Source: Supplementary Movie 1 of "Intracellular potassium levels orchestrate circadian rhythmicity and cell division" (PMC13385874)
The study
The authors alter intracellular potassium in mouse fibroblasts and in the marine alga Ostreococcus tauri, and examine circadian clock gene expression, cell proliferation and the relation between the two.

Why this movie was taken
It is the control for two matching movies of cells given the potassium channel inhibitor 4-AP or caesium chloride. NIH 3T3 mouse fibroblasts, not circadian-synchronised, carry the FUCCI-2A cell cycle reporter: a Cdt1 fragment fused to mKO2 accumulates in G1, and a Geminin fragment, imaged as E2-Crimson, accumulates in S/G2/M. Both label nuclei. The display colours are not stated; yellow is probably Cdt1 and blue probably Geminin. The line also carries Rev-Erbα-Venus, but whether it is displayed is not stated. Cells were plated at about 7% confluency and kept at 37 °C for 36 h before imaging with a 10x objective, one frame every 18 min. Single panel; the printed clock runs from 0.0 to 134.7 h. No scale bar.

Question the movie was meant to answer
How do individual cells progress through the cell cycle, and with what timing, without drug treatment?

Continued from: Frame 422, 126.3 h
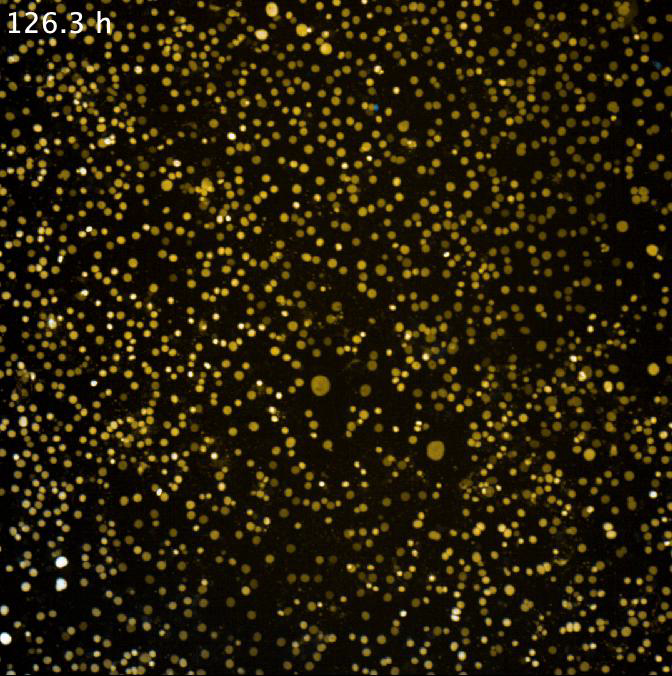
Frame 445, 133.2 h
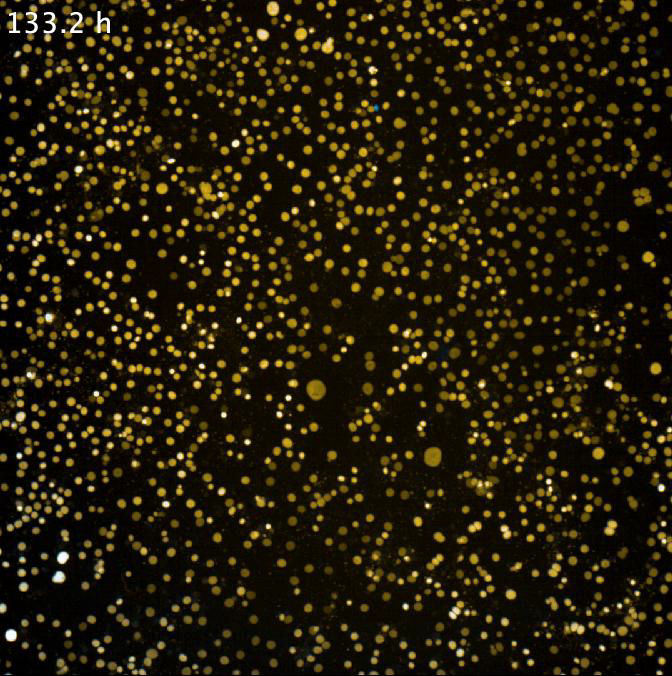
The fibroblasts remain an almost entirely Cdt1-positive G0 or prolonged-G1 monolayer, as for more than a day, with no convincing S-phase entry, but there are fewer of them. Nuclei in view fall to about 1,640, roughly a quarter below the plateau near 90 h. The loss is spread over every part of the field while fine debris has about doubled, which fits death and detachment better than cells crawling out of view. Small gaps open among the nuclei at the left and centre.

Death probably continues. The speckled cluster to the left of the left giant nucleus loosens and largely disperses by 133.2 h, while another patch above it, faint at 126.3 h, becomes a clump of small, bright bodies from about 129 h. The haze around the frayed pale pair thins, leaving a compact bright remnant. The lumpy upper-left clump around the lobed nucleus persists after about 10 h, so it is not simply a dying cell.

The giants remain Cdt1-positive after about 111 h. Normal cycle timing for comparison with the drug-treated cells therefore comes mainly from the first 50 h, before G1 begins to lengthen.

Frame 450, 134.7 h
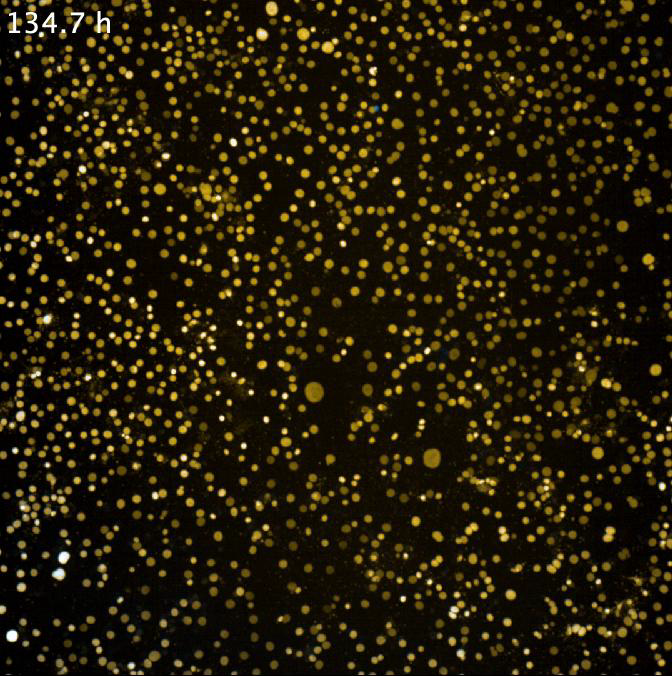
The fibroblasts finish the recording in their G0 or prolonged-G1 state, with no convincing switch to Geminin and no visible division in these last 1.5 h. The interval is short, but it continues the long arrest and slow loss.

Single-cell breakdown still outpaces any cycling I can see. To the left of the left giant nucleus, diffuse Cdt1 patches emerge among intact nuclei from about 133.5 h and remain at 134.7 h. This is probably reporter escaping from a failing nucleus, in apoptosis or another form of death, although a cell rounding up out of focus could look similar. The lumpy upper-left clump also gains a diffuse skirt by 134.4–134.7 h, so a cell beside the lobed nucleus may be dying.

The giants stay Cdt1-positive after about 112 h. Untreated cells thus cycle vigorously early, then stop, so the late arrest cannot be assigned to potassium disturbance.

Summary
In cycling fibroblasts, the Cdt1 fragment accumulates in G1. At S-phase entry SCF-Skp2 removes it and Geminin rises, until APC/C destroys Geminin around mitotic exit. The Cdt1-to-Geminin order in single nuclei supports the marker assignment. The cells begin sparse and asynchronous (about 185 nuclei in view at 0 h), more than triple to about 600 by 34 h with both phases mixed, and reach about 1,600 by 63 h. From about 63 to 86 h S/G2/M cells divide with little replacement, and number peaks near 2,200 at 86–94 h. By 93.9 h almost all nuclei are Cdt1-positive, in G0 or long G1. Because Geminin cells do not accumulate, the block lies before S phase; crowding and growth-factor depletion are the likely causes, but not shown. Afterwards cells migrate, some fragment, probably by apoptosis, and number falls by about a quarter to roughly 1,640 by 134.7 h.

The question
The movie answers this well for early times. Ordinary nuclei go from Cdt1 to Geminin, stay Geminin-dominant for about 5–7 h, divide, and give faint daughters that regain Cdt1. Daughters born at 15–35 h spend a median of about 7 h from first visible Cdt1 to the next switch. Cells that could be followed therefore cycle in very roughly 14 h, while the population doubles about every 18 h; tracking favours fast cells, and the switch point depends on display scaling. G1 then lengthens: within 10 h about three quarters of cells born at 32–42 h have switched, a quarter of those born at 50–58 h, and almost none born after 66 h. Comparison with the drugs is thus cleanest in the first 50 h. The matching movies look different: with 4-AP numbers rise more slowly from a sparser start and Geminin cells persist to about 100 h; with caesium numbers hardly rise and over a third of nuclei stay Geminin-dominant, a pattern the control never shows.

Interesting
First, large cells took different routes. An enlarged cell divided at 21.6 h, yet its two giant daughters stayed Cdt1-positive for about 112 h while neighbours cycled. Another failed cytokinesis at about 22 h but re-entered S phase and divided at 44 h, and a lobed nucleus left its Geminin phase without visible mitosis. High ploidy alone therefore does not explain the arrest, in line with reports that tetraploid fibroblasts can cycle when not damaged by drugs [PMC554097]. I am confident of the events, unsure of the mechanism. Test with EdU, DNA content, and p21 and DNA-damage staining.

Second, neighbours sometimes changed phase together. The upper-left cluster was mostly Geminin-positive at 47–48 h, Cdt1 at 57 h, and partly Geminin again at 62–65 h. This could reflect shared ancestry, local signals or circadian coupling. Confidence is moderate; test with lineage tracking alongside Rev-Erbα-Venus phase and comparison with unrelated neighbours.

Third, cell number falls in every part of the field during the plateau while fine debris roughly doubles. Spent medium, crowding or light damage could contribute. I am fairly sure of loss, less of apoptosis. Test with a caspase reporter, medium renewal and reduced illumination.

